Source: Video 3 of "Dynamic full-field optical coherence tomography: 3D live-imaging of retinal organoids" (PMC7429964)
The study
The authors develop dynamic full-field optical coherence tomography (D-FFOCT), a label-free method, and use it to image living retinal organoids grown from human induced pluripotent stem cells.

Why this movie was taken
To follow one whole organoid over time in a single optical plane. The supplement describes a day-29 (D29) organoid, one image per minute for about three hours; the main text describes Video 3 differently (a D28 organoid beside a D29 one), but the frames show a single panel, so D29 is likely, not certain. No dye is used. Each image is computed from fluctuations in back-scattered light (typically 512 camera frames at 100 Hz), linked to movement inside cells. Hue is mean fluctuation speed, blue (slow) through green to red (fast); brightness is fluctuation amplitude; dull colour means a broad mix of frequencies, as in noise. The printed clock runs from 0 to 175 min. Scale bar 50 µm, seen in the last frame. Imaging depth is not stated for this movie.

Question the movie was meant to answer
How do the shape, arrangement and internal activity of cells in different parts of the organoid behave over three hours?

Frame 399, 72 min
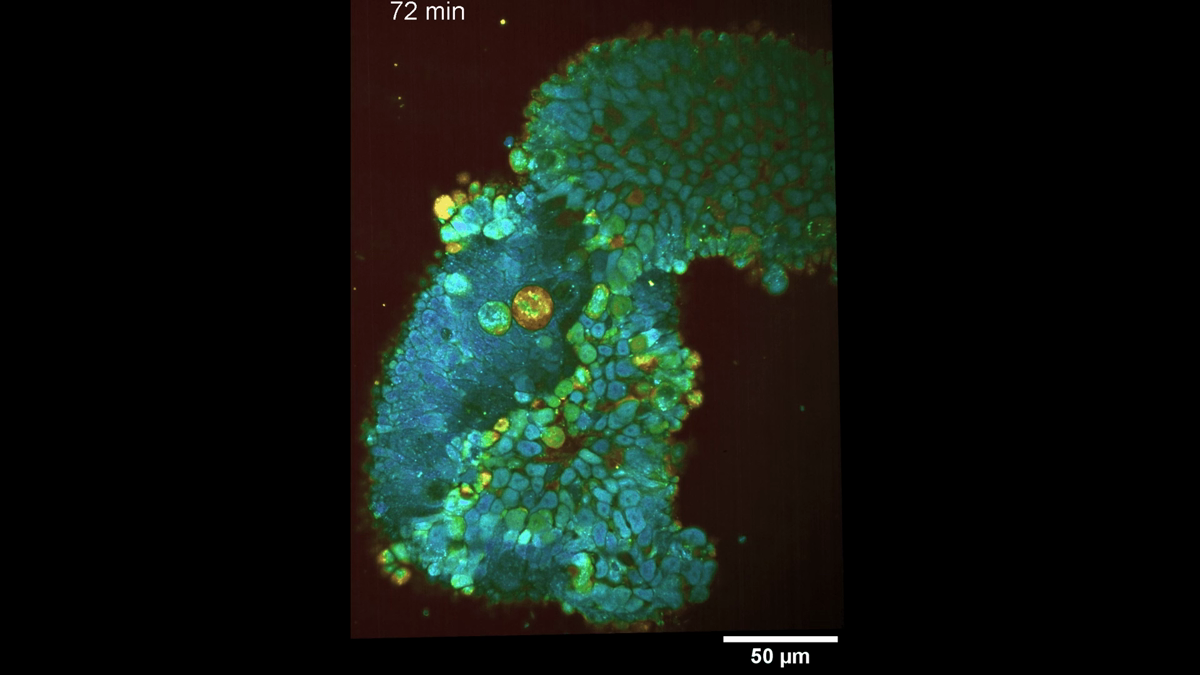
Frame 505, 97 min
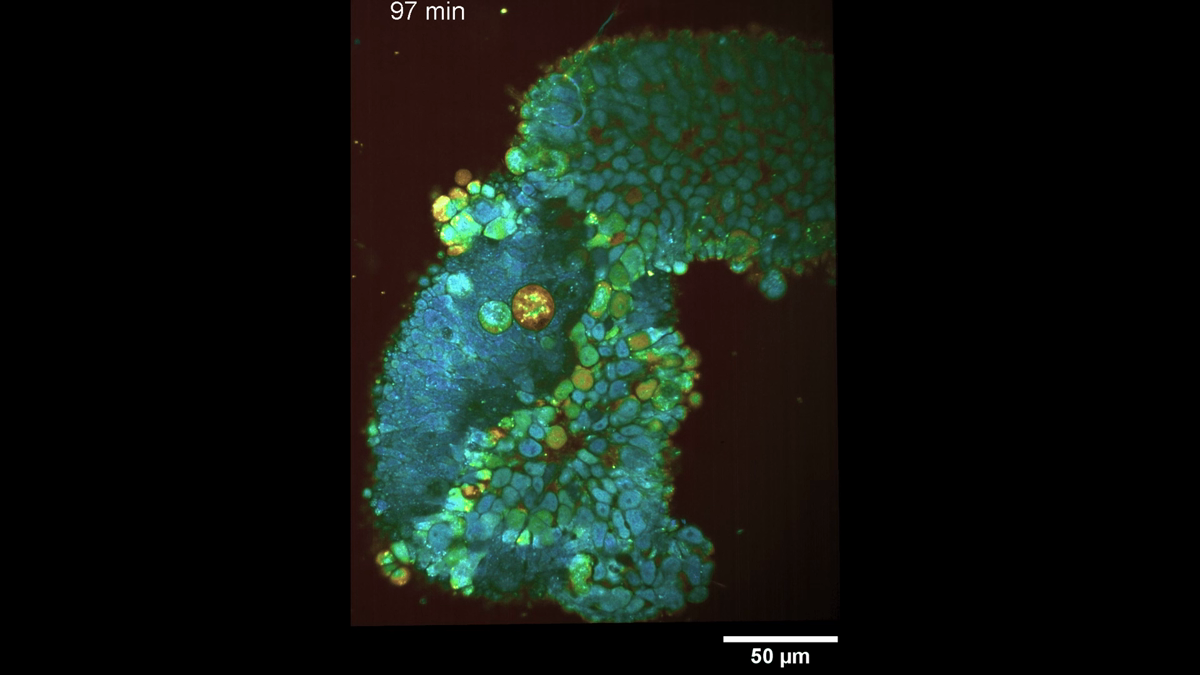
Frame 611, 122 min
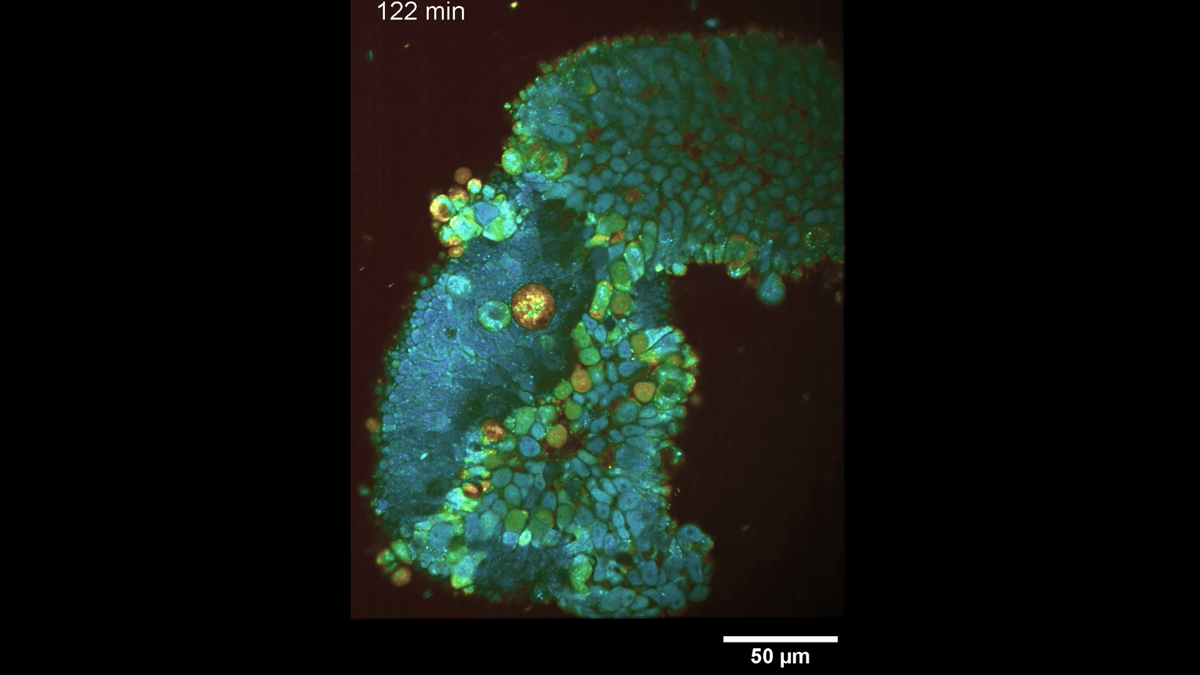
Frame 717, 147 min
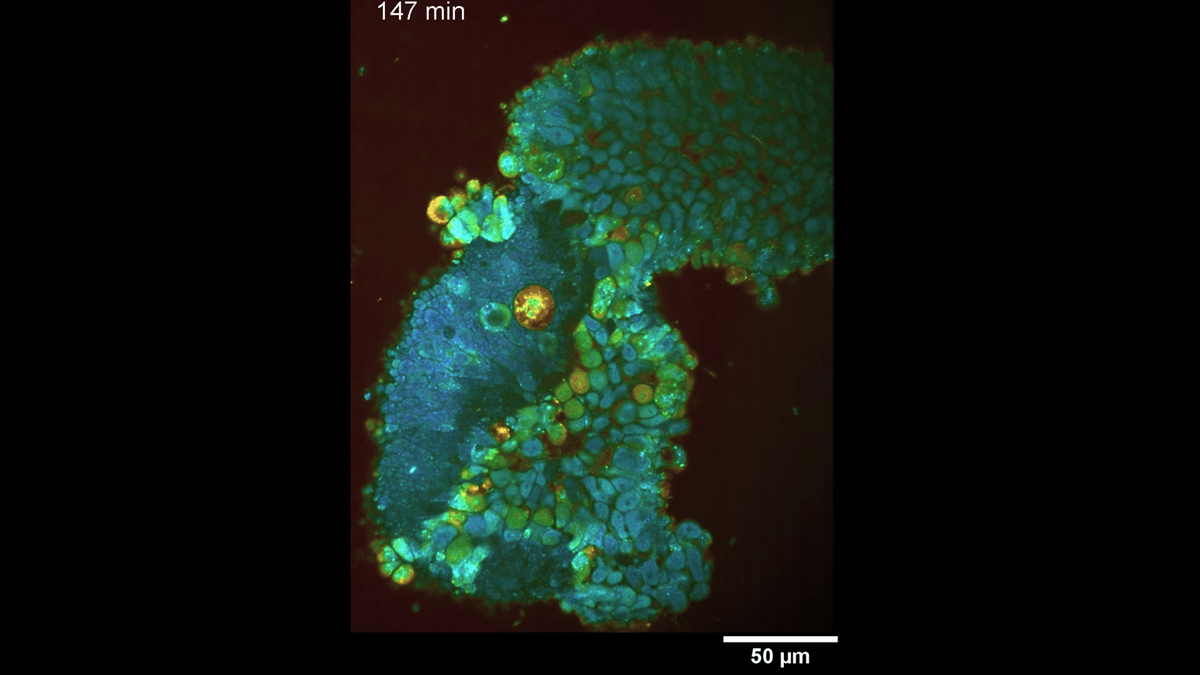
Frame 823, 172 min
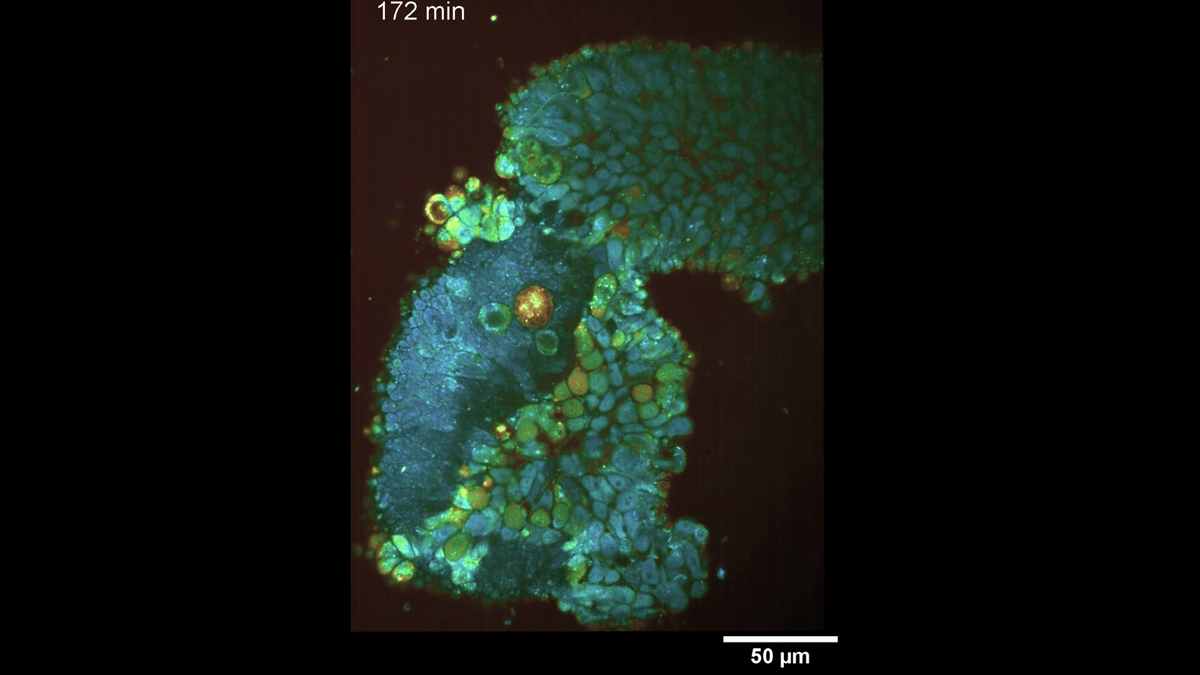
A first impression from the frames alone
A smooth, fast-fluctuating state that single cells may enter and leave without changing shape. Seen: individual cells turn smooth and uniformly fast, most clearly at about 80-95 min, while keeping their packed outline. The polygonal cell near the margin slows again by about 122 and no longer shows the state by 147. The authors call a similar D28 cell dying. Inference: if this is the same cell throughout, the state is reversible and is not committed death. Alternatives are a temporary loss of cytoskeletal restraint, an energy or calcium episode, or, because these small oval profiles may be largely nucleus, a change in nuclear rather than cytoplasmic motion. Replacement of one cell by another in the plane remains possible.

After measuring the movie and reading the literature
Fast smooth cell seems replaced, not recovered
In a living retinal organoid a few smooth, fast-flickering cell bodies come and go in the image, but none of the six followed was seen to slow down while keeping its outline, so recovery is not shown and local movement through the thin focal slice is the likelier cause.

What is missing comes first: this movie has no depth data and no death or nuclear label, so neither recovery nor passage through the focal plane can be proved.

The first reader saw cells of the loose region turn smooth and fast, and one margin cell slow again. The transient is real. At that cell, P, hue went from 0.46 to 0.17 at 90-110 min and back to 0.45, with tissue and medium hue flat. Texture fell and rose with it.

The unchanged outline is not. P emerges from granular material beside a bright cone, and by frames 729-763 granular material lies across it. Of 12 automatic tracks, 6 are smooth cell bodies. Three leave by losing their outline, one dims and becomes textured, and two stay fast to the end. None of the six slows inside a kept outline.

I therefore reject reversibility as shown and prefer local movement through the slice, about 60%. In the D28 depth stack, 7 of 11 smooth fast bodies are slower on both sides of their core, and 6 of 11 also become more textured on both sides; two carry granular caps like P's surroundings. The slice is 1.7 µm thick and drift is about 5 µm per hour before a loose correction.

Several results cut against me. None of the 11 depth profiles reaches P's full +0.28 slowing on exit, 4 of 11 fail the hue test, and the criteria were chosen afterwards on another organoid. More important, the whole plane did not shift: several neighbours stay matched from 110 to 150 min (0.79-0.87), while P, the patch above and the cone beside it change (0.26-0.46). E, in the same corner, goes at a similar time. So movement must be local, and sideways sliding is nearly as hard to exclude as axial passage. That the smooth part is a nucleus is inferred.

The persistent bodies may be stressed or dying. Video 2's labelled dying cell goes smooth green, orange, then bright fragments, and stressed RPE nuclei turn red (PMC9187748). This is untested here. The figures viewed, 1, 2 and 3, do not show these cells over time; Supplementary Fig. 2 could not be displayed.

Conclusion: fast smooth appearance partly confirmed; reversal not supported, 0 of 6. A z-stack at each time point with nuclear and death labels would settle it.

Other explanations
(a) Reversible state in one cell, about 10%. For: gradual slowing, stable position and left neighbour, persistent dot. Against: outline lost, 0 of 6 bodies reverse in place.
(b) Stress or death, P's smooth stage ending by breakdown, about 15%. For: Video 2's cell goes green, orange, then bright fragments; stressed RPE nuclei turn red. Against for P: final look is blue-green granular, not bright yellow fragments. For persistent B and C this remains possible and untested.
(c) A neighbouring cell sliding sideways over P, about 15%. For: granular material spreads from the cone side, and only one corner changes. Not separable from axial passage without depth.
(d) Display shift alone: rejected for P (flat tissue and medium). Noise-floor bias may still redden dim bodies such as D (value about 0.6 to 0.32).

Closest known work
Nearest opened: PMC9187748 (passages): D-FFOCT of stressed RPE, where nuclei become bright and red, dying cells are faster and dead cells dark. Same: a fast nuclear-scale signal. Differs: RPE monolayer with labels; no return in passages read. Also opened: PMC10539404 (passages): volumetric D-FFOCT of retinal organoids, cells with fast narrow-band signals, speckled yellow dying cells. Abstract only: PMC12384366 (full-field OCT of apoptosis/necrosis in HeLa), PMC6170572 (anastasis), PMC3698203 (live mouse retina). Left as new: nothing established; only an untested candidate for reversal (P).

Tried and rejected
Display or normalisation shift (flat controls). Whole-plane drift or a single re-focus jump (neighbours stay matched; no jump): rejected as sole cause, which narrows my first report. Moving tracker: failed, not used as tracking. First turnover tile at (330,380): probably mostly empty, replaced by masked grid. The raw 12-track count: half are not smooth cell bodies. Several raw tracks show slow hue later at a fixed point, but that point then holds other structures, so it is not evidence of recovery.

